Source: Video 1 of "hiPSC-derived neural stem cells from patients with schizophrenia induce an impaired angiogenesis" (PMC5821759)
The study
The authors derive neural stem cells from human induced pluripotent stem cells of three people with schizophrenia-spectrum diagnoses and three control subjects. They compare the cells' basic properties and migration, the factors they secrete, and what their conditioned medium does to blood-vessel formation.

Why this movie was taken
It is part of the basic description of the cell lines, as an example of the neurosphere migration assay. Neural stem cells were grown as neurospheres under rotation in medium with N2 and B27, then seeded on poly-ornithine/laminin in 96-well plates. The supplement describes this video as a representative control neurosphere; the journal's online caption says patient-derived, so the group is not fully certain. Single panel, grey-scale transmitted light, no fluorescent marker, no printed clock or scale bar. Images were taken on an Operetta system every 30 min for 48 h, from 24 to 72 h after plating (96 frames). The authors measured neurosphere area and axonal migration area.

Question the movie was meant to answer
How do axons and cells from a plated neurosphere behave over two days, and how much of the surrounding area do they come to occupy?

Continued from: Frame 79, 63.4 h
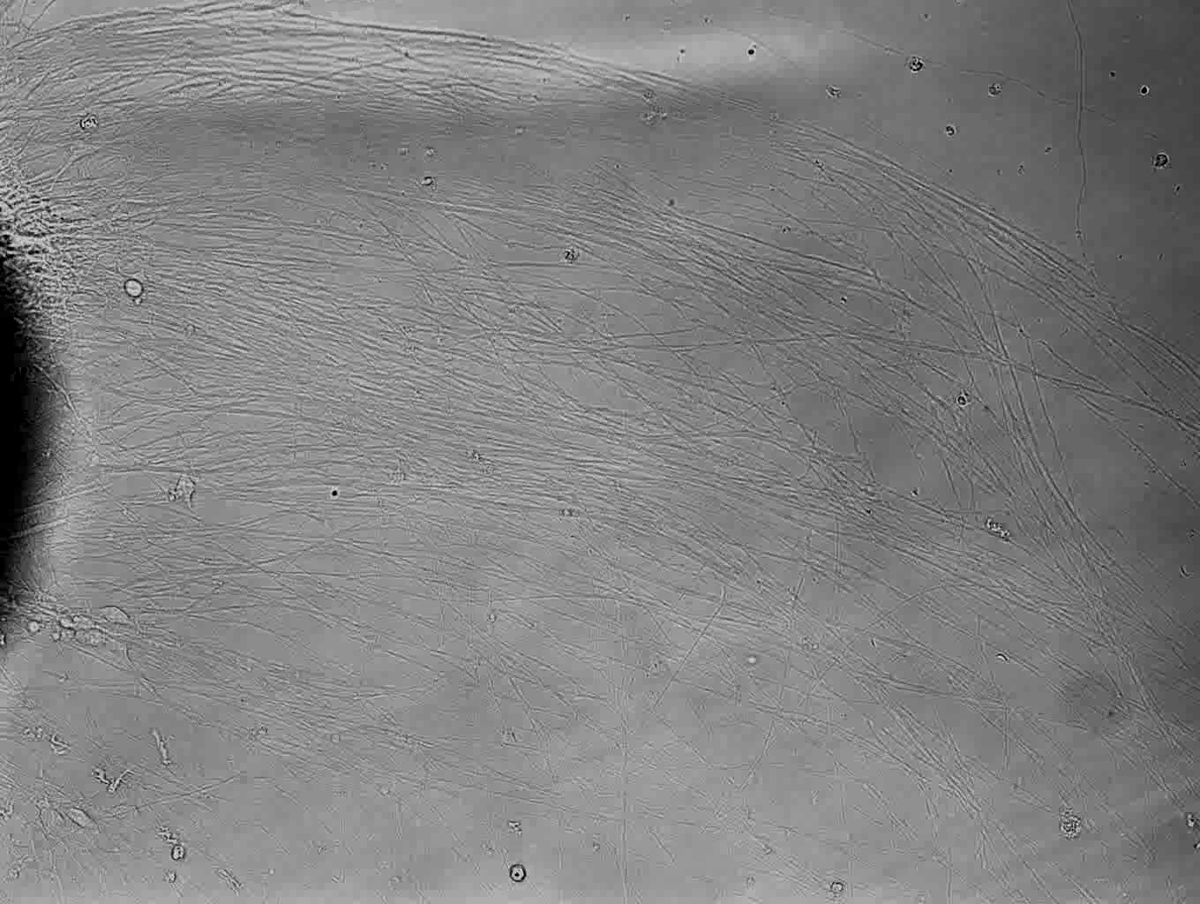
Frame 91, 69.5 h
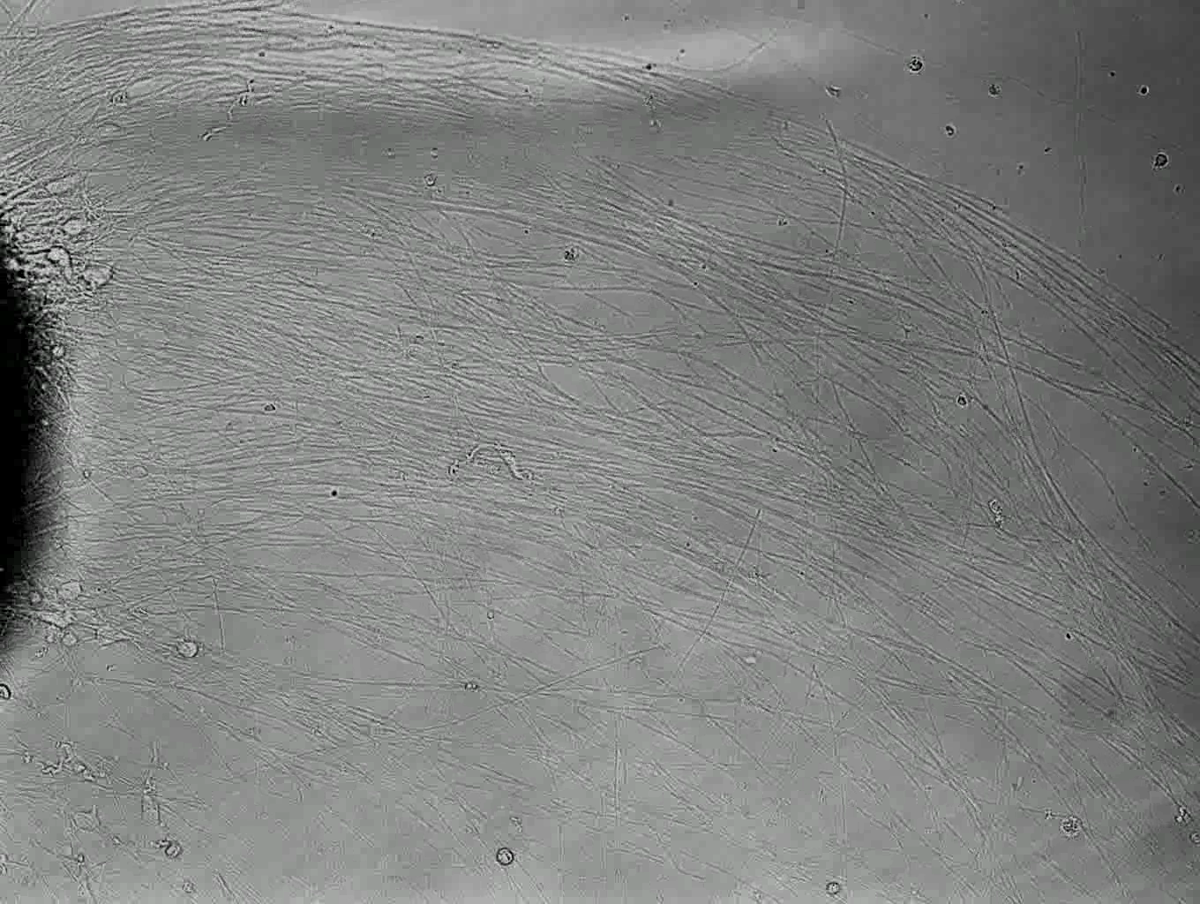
Cells stay near the sphere and move individually, some outward and some back. The rounded cell outside the upper flank becomes angular at about 66 h and slides back by roughly 4% of the field's width to join polygonal cells there by 67.5 h; from about 68.5 h it edges outward again. Retained attachments could have pulled it back, though its identity through one blurred image is only likely. A rounded cell from the lower cluster instead moves out along the axons, gaining about 6% of the field's width between 66 and 69.5 h. The diamond-shaped cell fades and reappears with focus, in almost the same place at 69 h, so its probing has produced no migration.

The fastest object is probably not a migrating cell. A long, bent, refractile thread enters over the outer bundle from beyond the field at 64.9 h and cuts obliquely across the axons, covering about a seventh of the field's width per hour until 67.5 h and less than half that afterwards. It outpaces the tracked cells about tenfold and changes shape between frames. A loose cell or fragment, carried by fluid and snagging on fibres, explains this better than crawling. By 69.5 h a similar profile lies near its starting point.

Axons remain dense, and a steep straight process near the outer tract, visible from about 66 h, continues the pattern of crossing.

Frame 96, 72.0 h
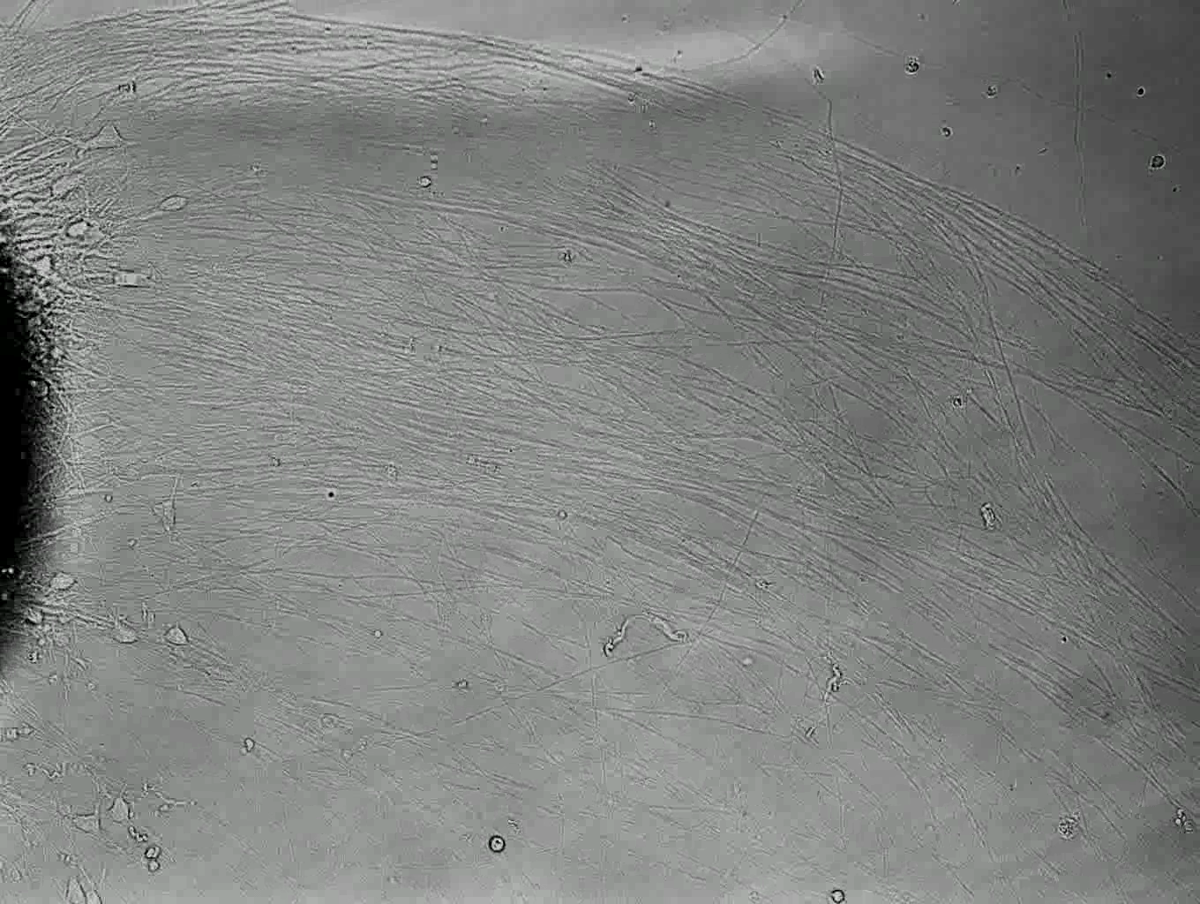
Migration by crawling is clearest at the upper flank, where several cells loosen from the cluster. One, probably the cell that had slid back, extends a tapered process along the axons, and its body follows steadily, gaining about a fortieth of the field's width in 2.5 h; it later becomes blocky. By 72 h a teardrop-shaped neighbour trails a thin process, and a triangular cell has spread nearby. The lower rounded cell stops, becomes pointed and draws slightly back. The probing cell among the axons facing the sphere is distinct again by 72 h, now triangular and no further out than at 63 h.

The far-travelling thread surges around 70-70.5 h, then slows, while the second elongated profile takes a similar oblique path at over a quarter of the field's width per hour, faster than the quickest axons. That speed and shared route support loosely attached cells or fragments carried by fluid, not migration.

The movie ends with axons occupying most of the field, while most identifiable migrating cells remain near the sphere: axonal area expands much faster than cellular area.

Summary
The neurosphere spreads by two processes of very different speed. Axons extend as growth cones grip laminin and push forward, the quickest covering about a tenth of the field's width per hour, while cell bodies must detach from the sphere and haul their nuclei. At 24 h probable axons already fanned out, and one pioneer had reached the field's lower edge. By 36 h others had reached the far side. From about 37 to 48 h followers increasingly thickened existing routes and gathered into bundles, probably through axon-axon adhesion, though some crossed steeply. Exploration continued: one pioneer was touched by another axon at 53.3 h, retracted, restarted after 56 h and crossed it.

Cell bodies lagged and often reversed. The spindle-shaped cell on the outer bundle advanced, then slid back and left the field beside the sphere by about 40 h. A cell below the sphere followed an axon bundle for about a seventh of the field's width between 30 and 50 h, more than ten times slower than the leading axons, before drawing back. More cells emerged at the flanks from 46-50 h and made short outward and backward moves. The fastest far-travelling profiles were probably carried by fluid. The movie therefore shows early, extensive axon outgrowth and slow, short-range migration, without identifying the cell types.

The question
The movie answers this partly. Axons spread quickly, bend, bundle and cross. A line-tracing estimate puts them in about two-fifths of the visible field at 24 h, seven-tenths at 36 h and three-quarters at 48 h; focus changes then hide any further gain. A few cells migrate from about 26 h, but most emerge late: at 63.4 and 72.0 h most recognisable ones near the sphere lie within roughly a tenth of the field's width of its edge. Cells in the lower corner may have left a part of the sphere outside the view.

Total area cannot be given. Only one side of the sphere is visible, axons already leave the field at 24 h, there is no scale bar, and focus changes which fibres can be seen. One sphere of uncertain group supports no patient-control comparison.

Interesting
Many axons curve clockwise as they advance (24-42 h). This could reflect intrinsic growth-cone handedness, as in hippocampal cultures (PMC5736583), but flow or well geometry remains possible. Fibres in the companion movie look generally straighter, so the bend may not be universal. I am confident of the curvature, not its cause. Tracking axons around whole spheres, in still medium and different well positions, would separate these; perturbing myosin or filopodial rotation could then test the mechanism.

Cells move slowly and often reverse. Trailing attachments may pull them back, or axons may limit their access to laminin; most may also need time to differentiate. The reversals are clear here; their cause is a guess. Nuclear and lineage reporters, cutting trailing processes and replating on fresh laminin could distinguish these.

One pioneer retracted just after another axon touched it, yet later crossed that axon. Contact repulsion, a mechanical pull or coincidence could explain this; I am sure of the sequence only. Many such encounters, imaged every few minutes, would tell.

The sphere's dense edge advances slightly into the field and lengthens between 24 and 72 h. Proliferation, flattening or displacement by axon tension could explain this; I am moderately sure of the change, although focus affects the edge. Whole-sphere three-dimensional imaging, EdU labelling and severing axons on one side would test them.

